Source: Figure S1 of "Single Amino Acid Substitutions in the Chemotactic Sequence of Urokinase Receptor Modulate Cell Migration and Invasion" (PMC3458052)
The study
The authors express human uPAR, either wild type or with serine 90 replaced by proline (S90P) or glutamic acid (S90E), in human embryonic kidney (HEK) 293 cells, which make neither uPAR nor its ligand uPA. They test adhesion, signalling, shape and movement.

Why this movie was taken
It records basal movement of one stable clone, 293/uPARwt-3 (wild-type uPAR), for comparison with separate movies of the mutant clones. Cells were plated sparsely in growth medium 24 h earlier and filmed at 37°C, 5% CO2, with no chemoattractant gradient described. Single panel, phase contrast, no fluorescent marker. Coloured lines are overlaid tracks of 9 randomly chosen cells; colours and small numbers only identify tracks, and whole tracks are already drawn in the first frame. Stated timing: 70 min, one frame every 15 s; the file has 350 frames, which does not match exactly, so the time per frame is unsure. No clock or scale bar.

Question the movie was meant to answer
How do these cells move without added stimulus, how far do they get, and how direct or winding are their paths?

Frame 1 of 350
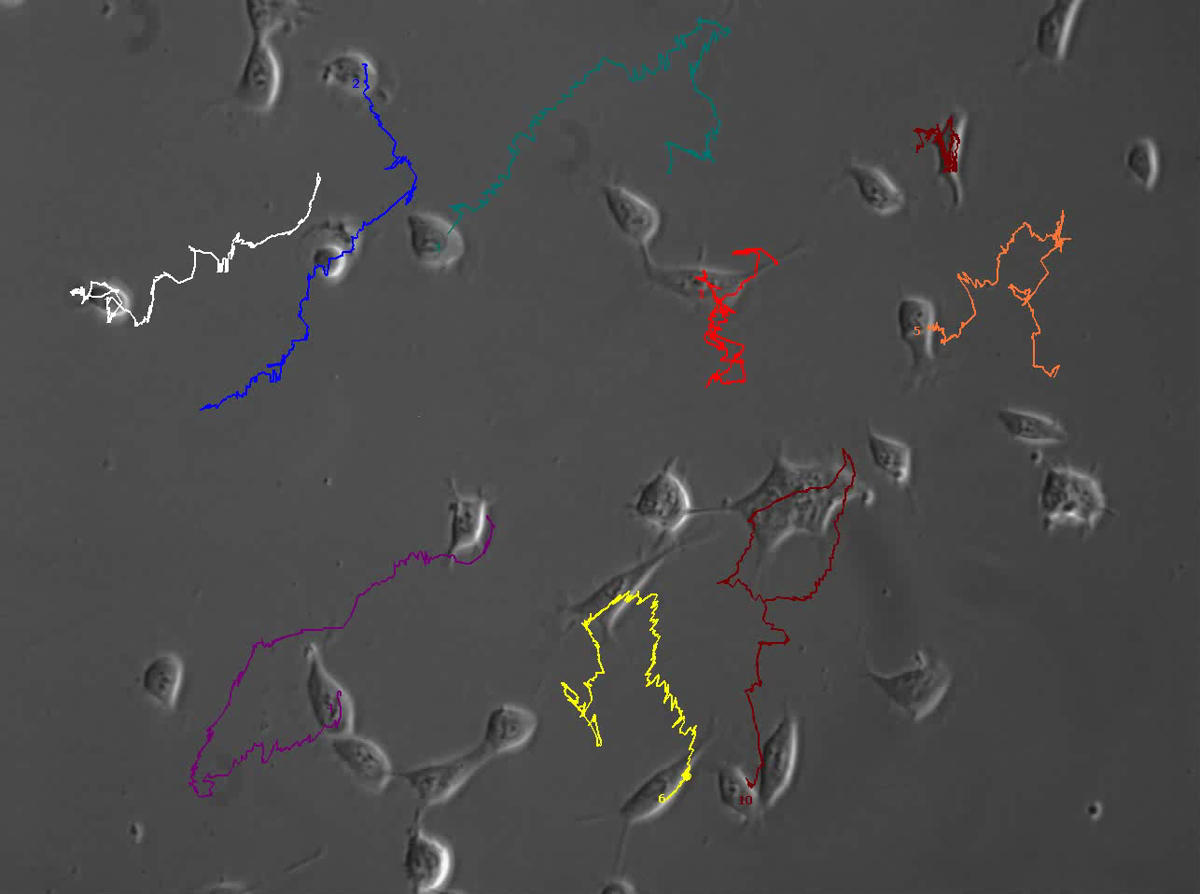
Each cell here is a HEK 293 cell carrying human wild-type uPAR, a receptor held in the outer membrane by a lipid (GPI) anchor. With no cytoplasmic tail, uPAR must signal through partners. In other work, it binds vitronectin, which serum deposits on culture plastic, and cooperates with integrins and formyl-peptide receptors to drive actin-based protrusion through Rac. Serine 90 lies in the SRSRY stretch of the linker between domains 1 and 2, implicated in chemotactic signalling, which is why the mutants make a useful comparison. Because the cells make no uPA and no gradient is described, the movie probes basal migration: the cell must choose its own direction.

After 24 h the cells are attached but unevenly spread. Many are compact teardrops or ovals, some with a thin tail, suggesting front-rear polarity. Others are spindles, and one broad, flat cell extends several corners, as if pulling in competing directions. Thin strands join some neighbours, either adhesive contacts or perhaps remnants of division.

The pre-drawn tracks forecast the answer rather than show movement yet: several cells will travel several cell lengths along bending or doubling-back paths, while one will barely leave its place. That pattern suggests persistent but unguided walking.

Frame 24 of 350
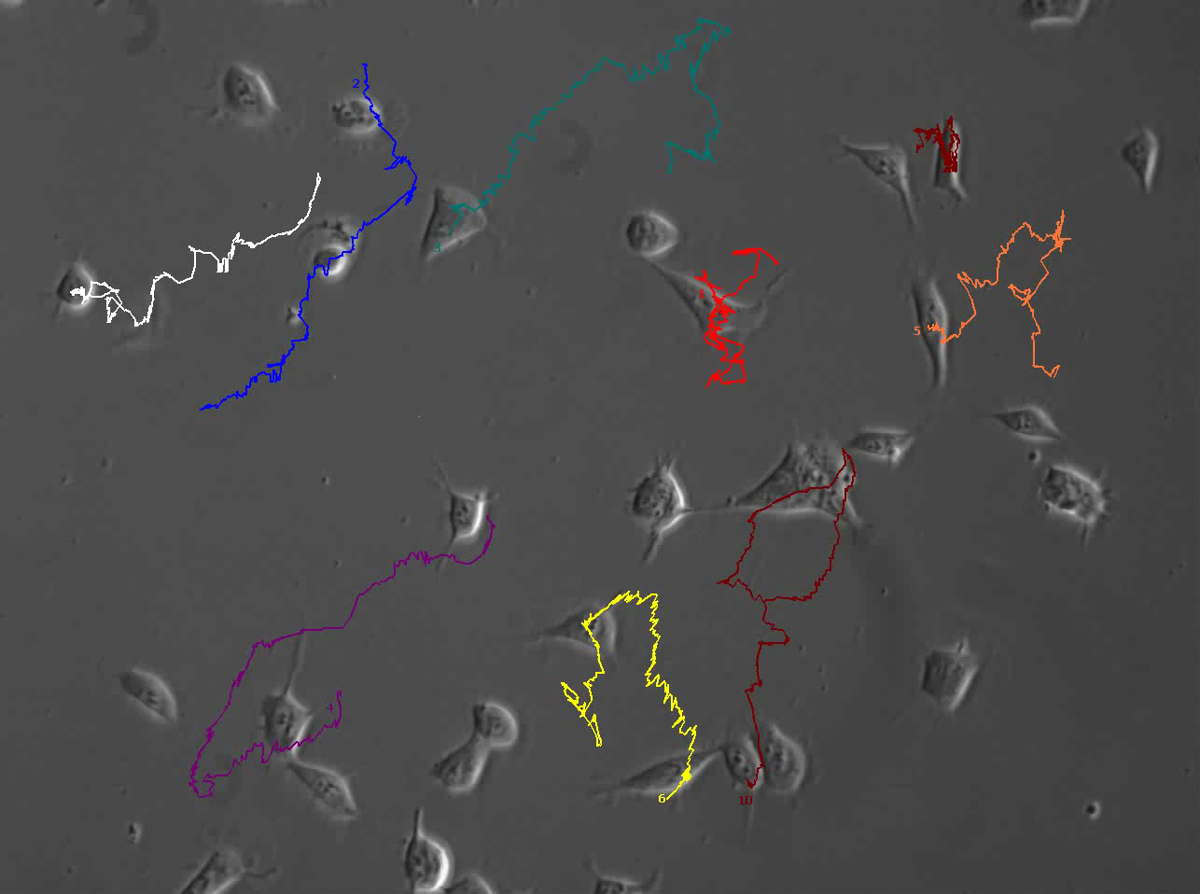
The cells are already walking, and much of their movement comes from changing shape and letting go of neighbours. Several of the thin links seen earlier part: the teardrop beside the jagged-track cell withdraws its tail and becomes oval, the pair near the upper edge separates, and the spindle above cell 6 gathers its long process into a compact, fan-edged body once its strand to the star-shaped cell gives way. These look like stretched contacts failing under actomyosin tension, though the division-remnant idea stays open. The star-shaped cell keeps its strand to the broad cell and stays put, consistent with tethering.

Cell 2 advances along its path, and cell 4 shifts sideways, trailing a thin tail. Cell 5 stretches into a spindle with little net travel, while cell 3 broadens into a fan, probably a new Rac-driven lamella. Neighbours head different ways, as expected without a shared cue. Displacements near a cell length in about 5 minutes would be fast for HEK cells, so the frame interval may be longer than stated.

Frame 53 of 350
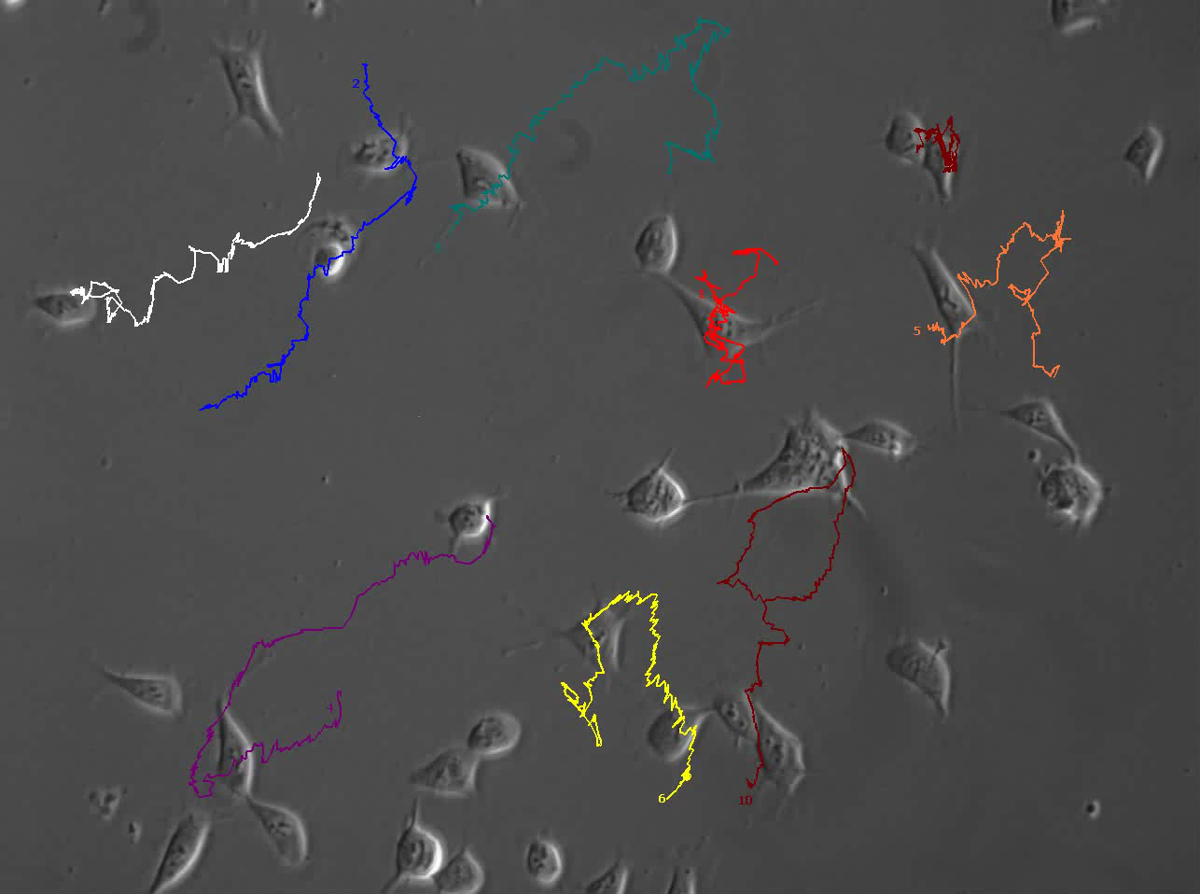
The cells are now showing the full crawling cycle: front advance, rear adhesion, then sudden release. Cell 3 supports the earlier lamella idea, since it moves off on its fan side, stretches a tail behind it, then pulls the tail in. Cell 6 collapses its long rear process within about six frames, and the spindle becomes a compact oval farther along its path. Its front tip is joined to cell 10 throughout, so that contact may have been the anchor toward which the body recoiled. Slow stretch and fast recoil probably reflect myosin-driven contraction overcoming integrin- or uPAR-vitronectin-type attachments. Cell 5 is still in the stretched phase, its body moving ahead while a thin tail stays anchored.

Contacts are also being made: the cell beside the nearly stationary track withdraws its tails and closes up against that cell, and a spindle reaches a rounded neighbour. Cell 4 travels with the neighbour at its end, so contact does not always hold cells in place, though the star-shaped cell remains tethered and nearly still. Headings remain unrelated across the field.

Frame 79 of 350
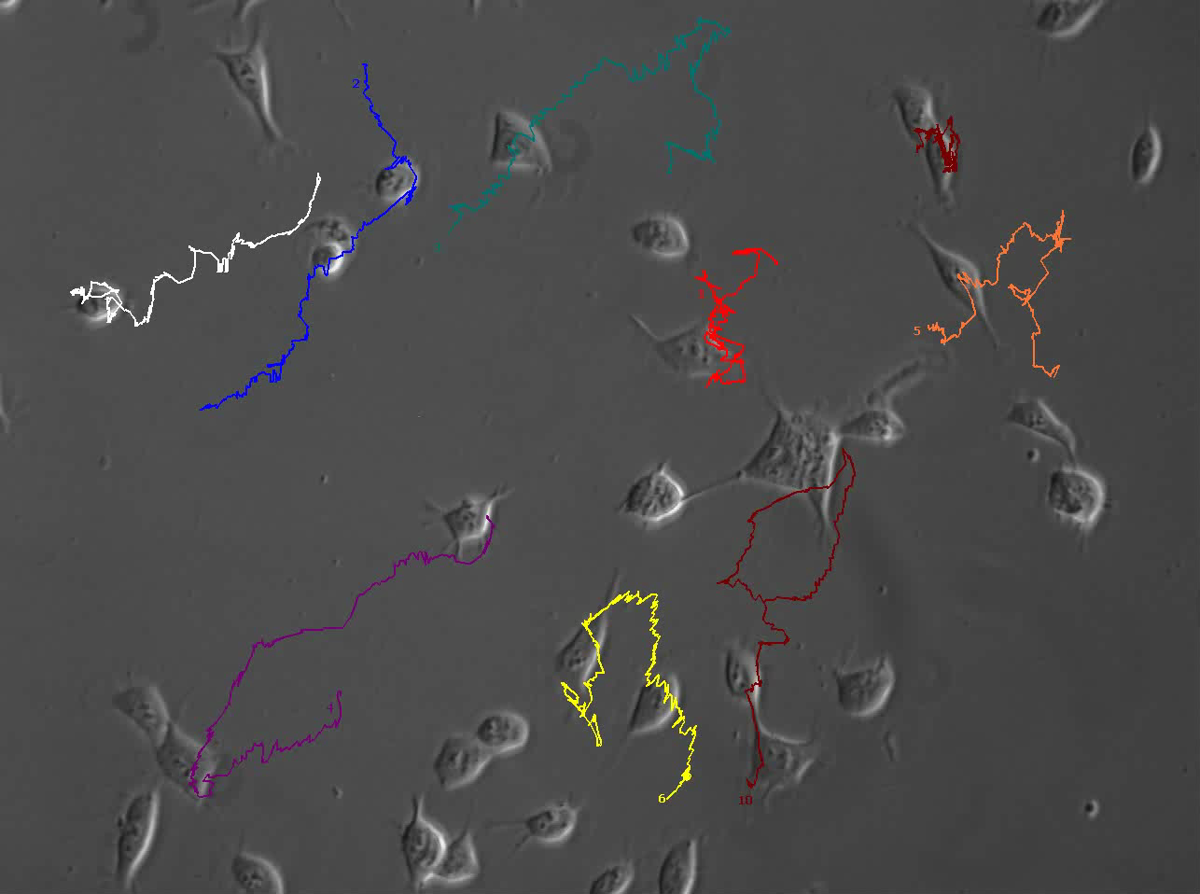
The cells keep exchanging partners, so most contacts made so far look brief. Cell 10 pulls away from cell 6 and moves on with a thin tail still behind it, while cell 6 turns from oval to wedge-shaped and heads another way. Cell 4 parts from its travelling companion, then meets a different neighbour. Such separations suggest weak cell-cell adhesion, perhaps with some contact-triggered repolarisation.

Tail release again sets the pace. Cell 5 frees its long anchored tail early, then stretches out again at both ends. The jagged-track cell first loses its long process, then its link to the teardrop, and shifts away from the lost process as a broad fan; the teardrop rounds into an oval. This fits competing protrusions, where losing one anchorage lets the opposite side win, and could explain the sharp turns in that track.

Cell 3 advances steadily with its broad shape, probably under sustained Rac-driven protrusion. The star-shaped cell, still tethered to the broad cell, hardly moves, which supports tethering.

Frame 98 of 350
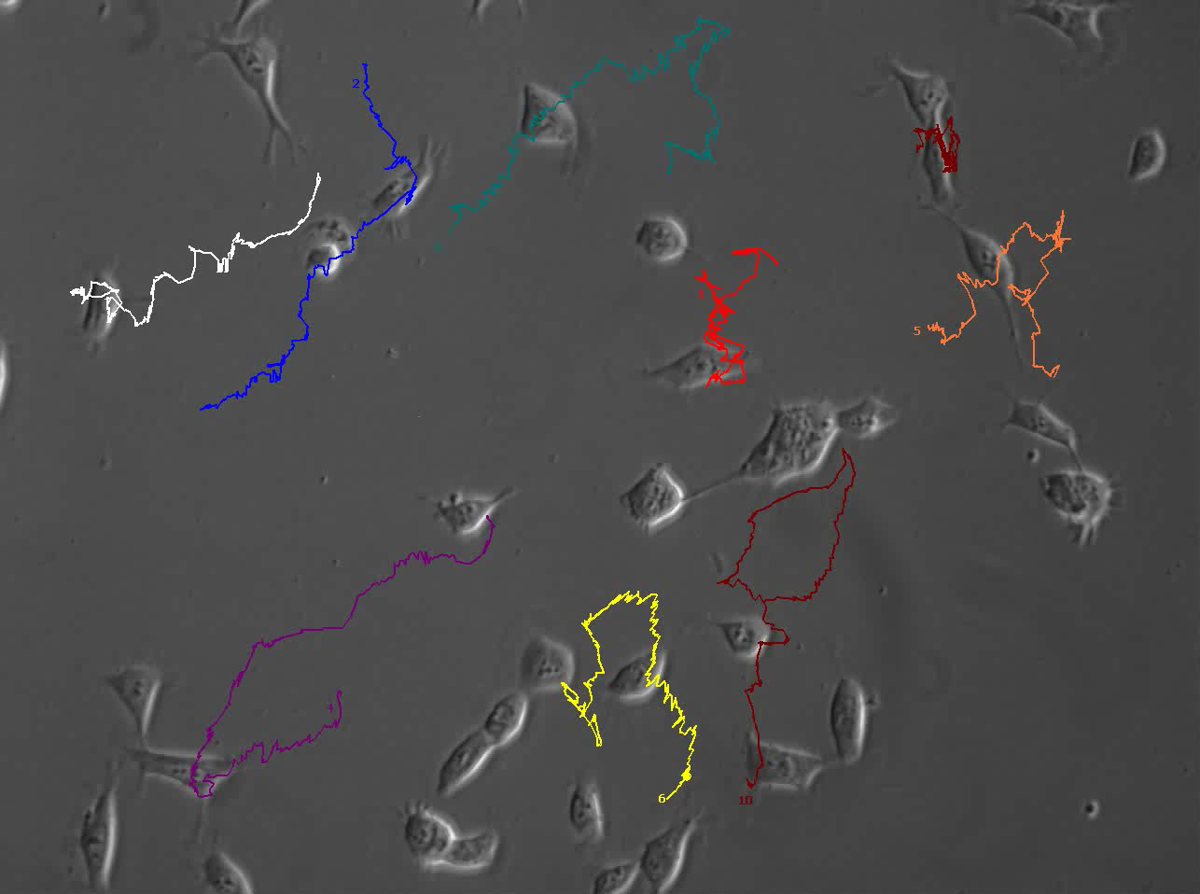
The cells are again gaining ground by dropping attachments, and cell 10 shows the sequence clearly. Its tail stays anchored beside the flat cell behind it while the body creeps forward, then pulls in quickly late in the interval, leaving a compact cell with a wider front. The spindle beside cell 6 likewise loses its long process and becomes a broad, rounded cell on the opposite side. Both fit slow tension build-up followed by adhesion failure, probably driven by myosin.

The broad cell withdraws its lower process but keeps the strand to the star-shaped cell, and lengthens along the line joining its two neighbours. This suggests that the remaining attachments set its axis of tension. The star-shaped cell still hardly moves, though being sedentary could also be why the strand survives.

Cell 5 shifts sideways while stretched, one tip now apparently reaching the cell on the short track. Cell 4 flattens as its neighbour draws back to a thin link. Cell 3 keeps advancing as a wedge, without needing a dramatic release.

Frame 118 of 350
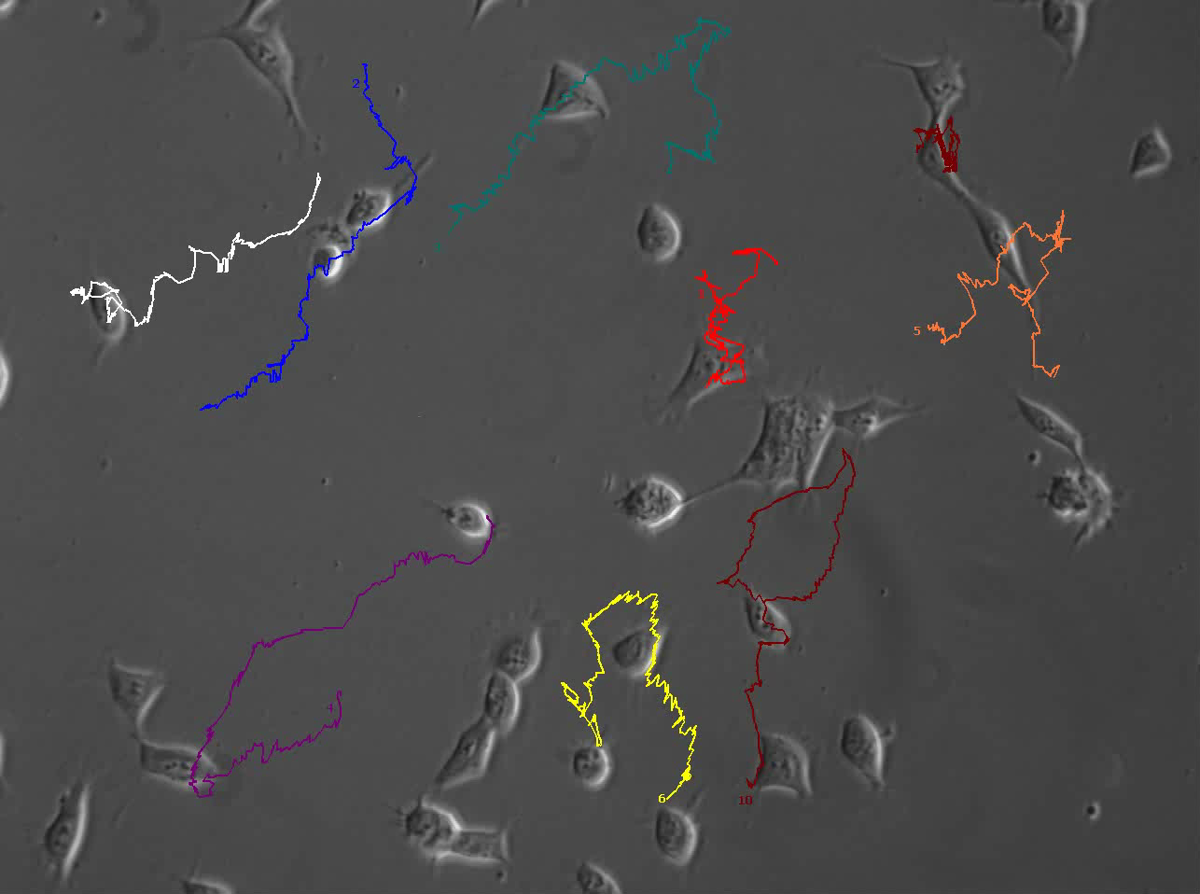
The cells mostly shed attachments and compact in this interval, and only some turn that release into travel. The flat cell behind cell 10 loses its link to the neighbouring spindle about midway. Both then shorten and broaden, as expected if they had been holding each other under tension. Cell 10 pulls in its side tip and slides forward as an oval. Cell 2 withdraws most of its ragged rear and closes up against the rounded cell ahead, and the small spindle below cell 6 rounds up while moving toward it. The compact shapes probably reflect lost adhesion under cortical contraction; nothing here shows division.

The broad cell respreads into a many-cornered sheet, weakening my idea that its attachments fix its axis, although the strand to the star-shaped cell survives. Cell 5 draws up its lower tail but stays joined to the short-track cell, and the cell beside cell 6 narrows into line with a neighbouring pair, so some contacts persist. Cell 3 continues on its heading, still broad.

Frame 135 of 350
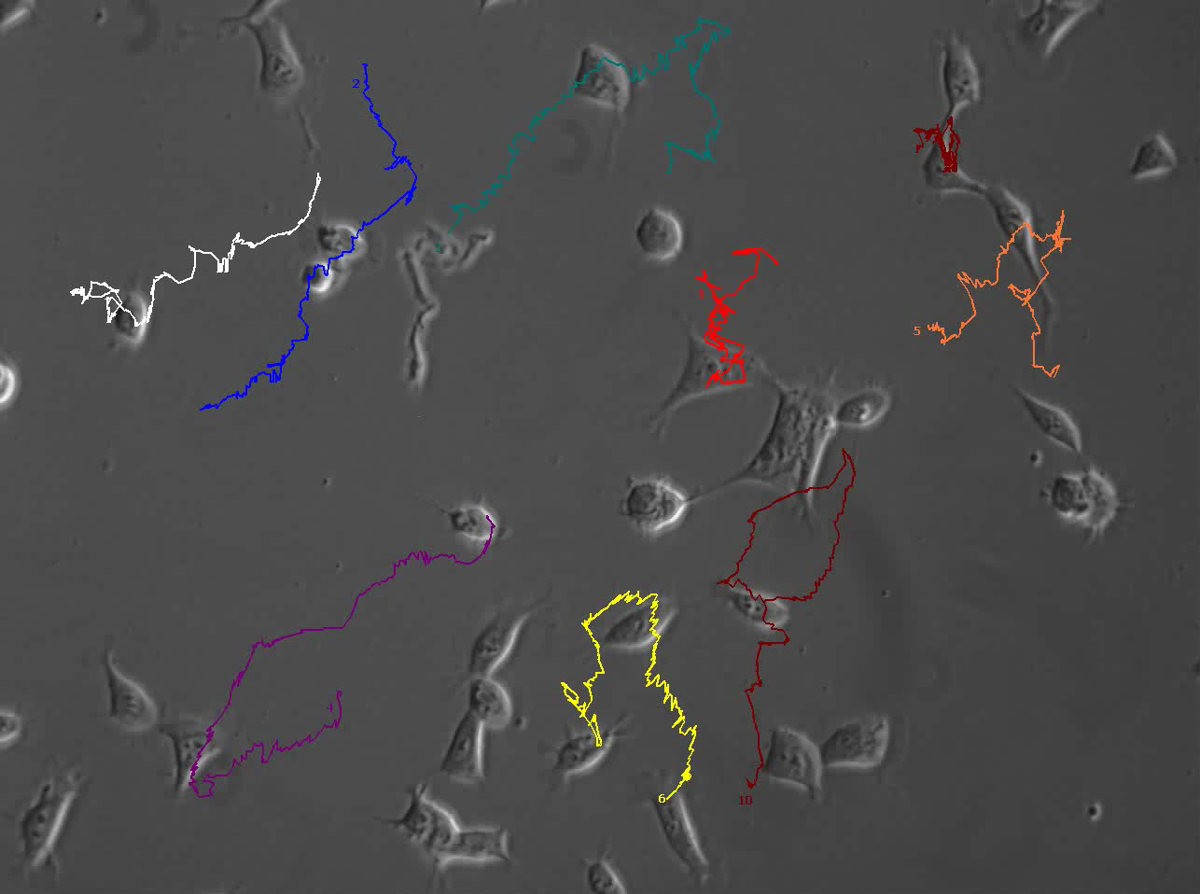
Many cells swing back from compaction to spreading, which shows that their rounding was part of a reversible crawling cycle. The small cell below cell 6 changes from round to a spiny spindle, the oval beneath it stretches out, and the compact cell near cell 10 broadens until it touches the flat cell it had earlier separated from. Renewed actin protrusion and adhesion probably drive this.

Release continues elsewhere: cell 4 and its neighbour part early and both narrow, while the cell beside the broad one draws in its long tip and becomes oval. Cell 10 turns sideways as it advances, and cell 3 moves on with a new thin tail. The jagged-track cell reaches the broad cell, whose strand to the star-shaped cell survives. Cell 5 stays linked to the short-track cell but regrows its lower tail.

The branched strand near cell 2 appears abruptly and whole, so it probably drifted in rather than grew from a cell.

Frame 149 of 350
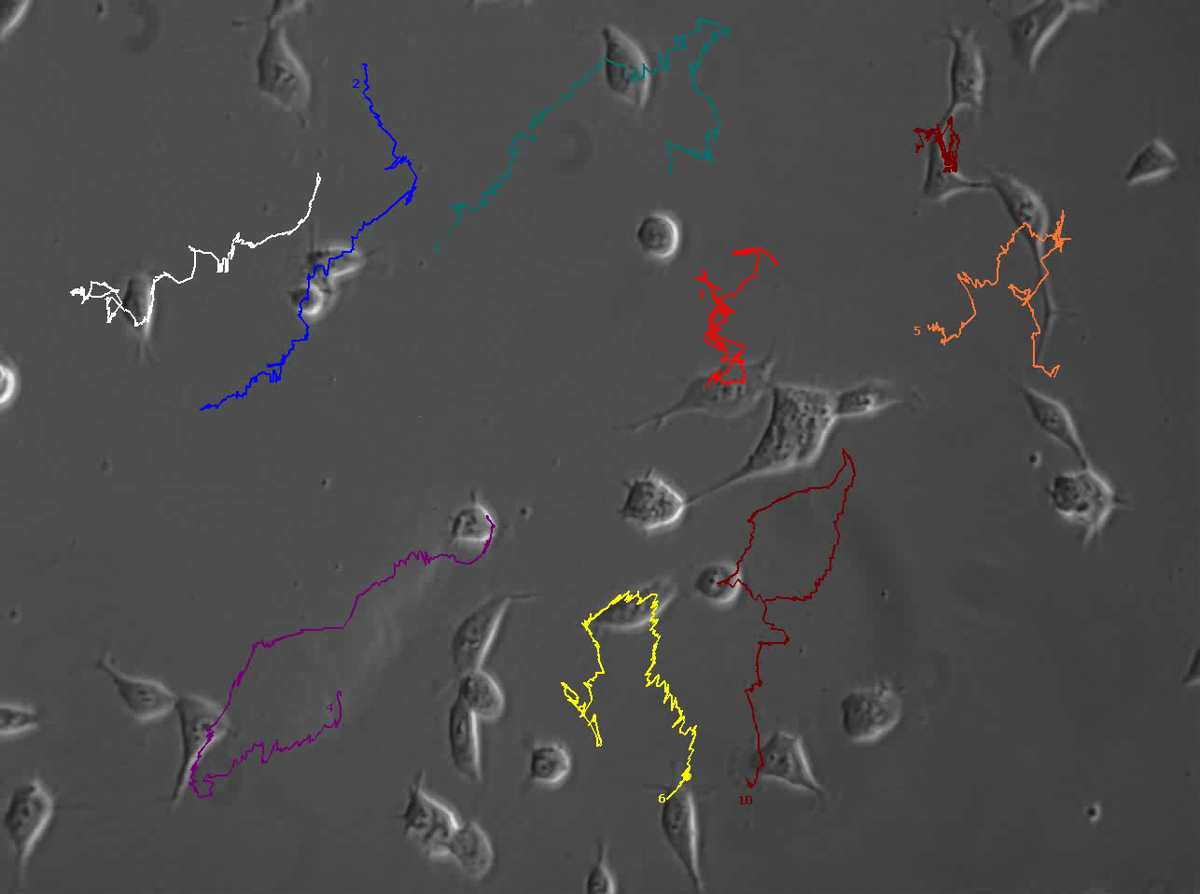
The cells return to compaction, and cell 10 shows how loss of spread area can go with a change of direction. It draws its elongated body into a ball early on, then creeps sideways while still round, so rounding does not fully stop it; weakened adhesion with continued cortical contraction is the probable cause. The small cell below cell 6 rounds almost on the spot, losing its spines, so compaction alone does not give travel. The former teardrop above the jagged-track cell loses its last corners and becomes a smooth, still sphere, which could be ordinary detachment or the start of mitotic rounding.

The two flat cells near cell 10's starting point separate late, one recoiling into an oval and the other becoming triangular, as expected when a tensed contact fails. The broad cell draws in its lower corner, leaving taut, inward-curving edges but keeping its strand to the star-shaped cell. The jagged-track cell presses against it while lengthening a tail on the opposite side.

Cell 3 advances, now narrower with its tail withdrawn, and cell 4's neighbour swings back into contact with it. The branched strand drifts off, confirming it was floating material.

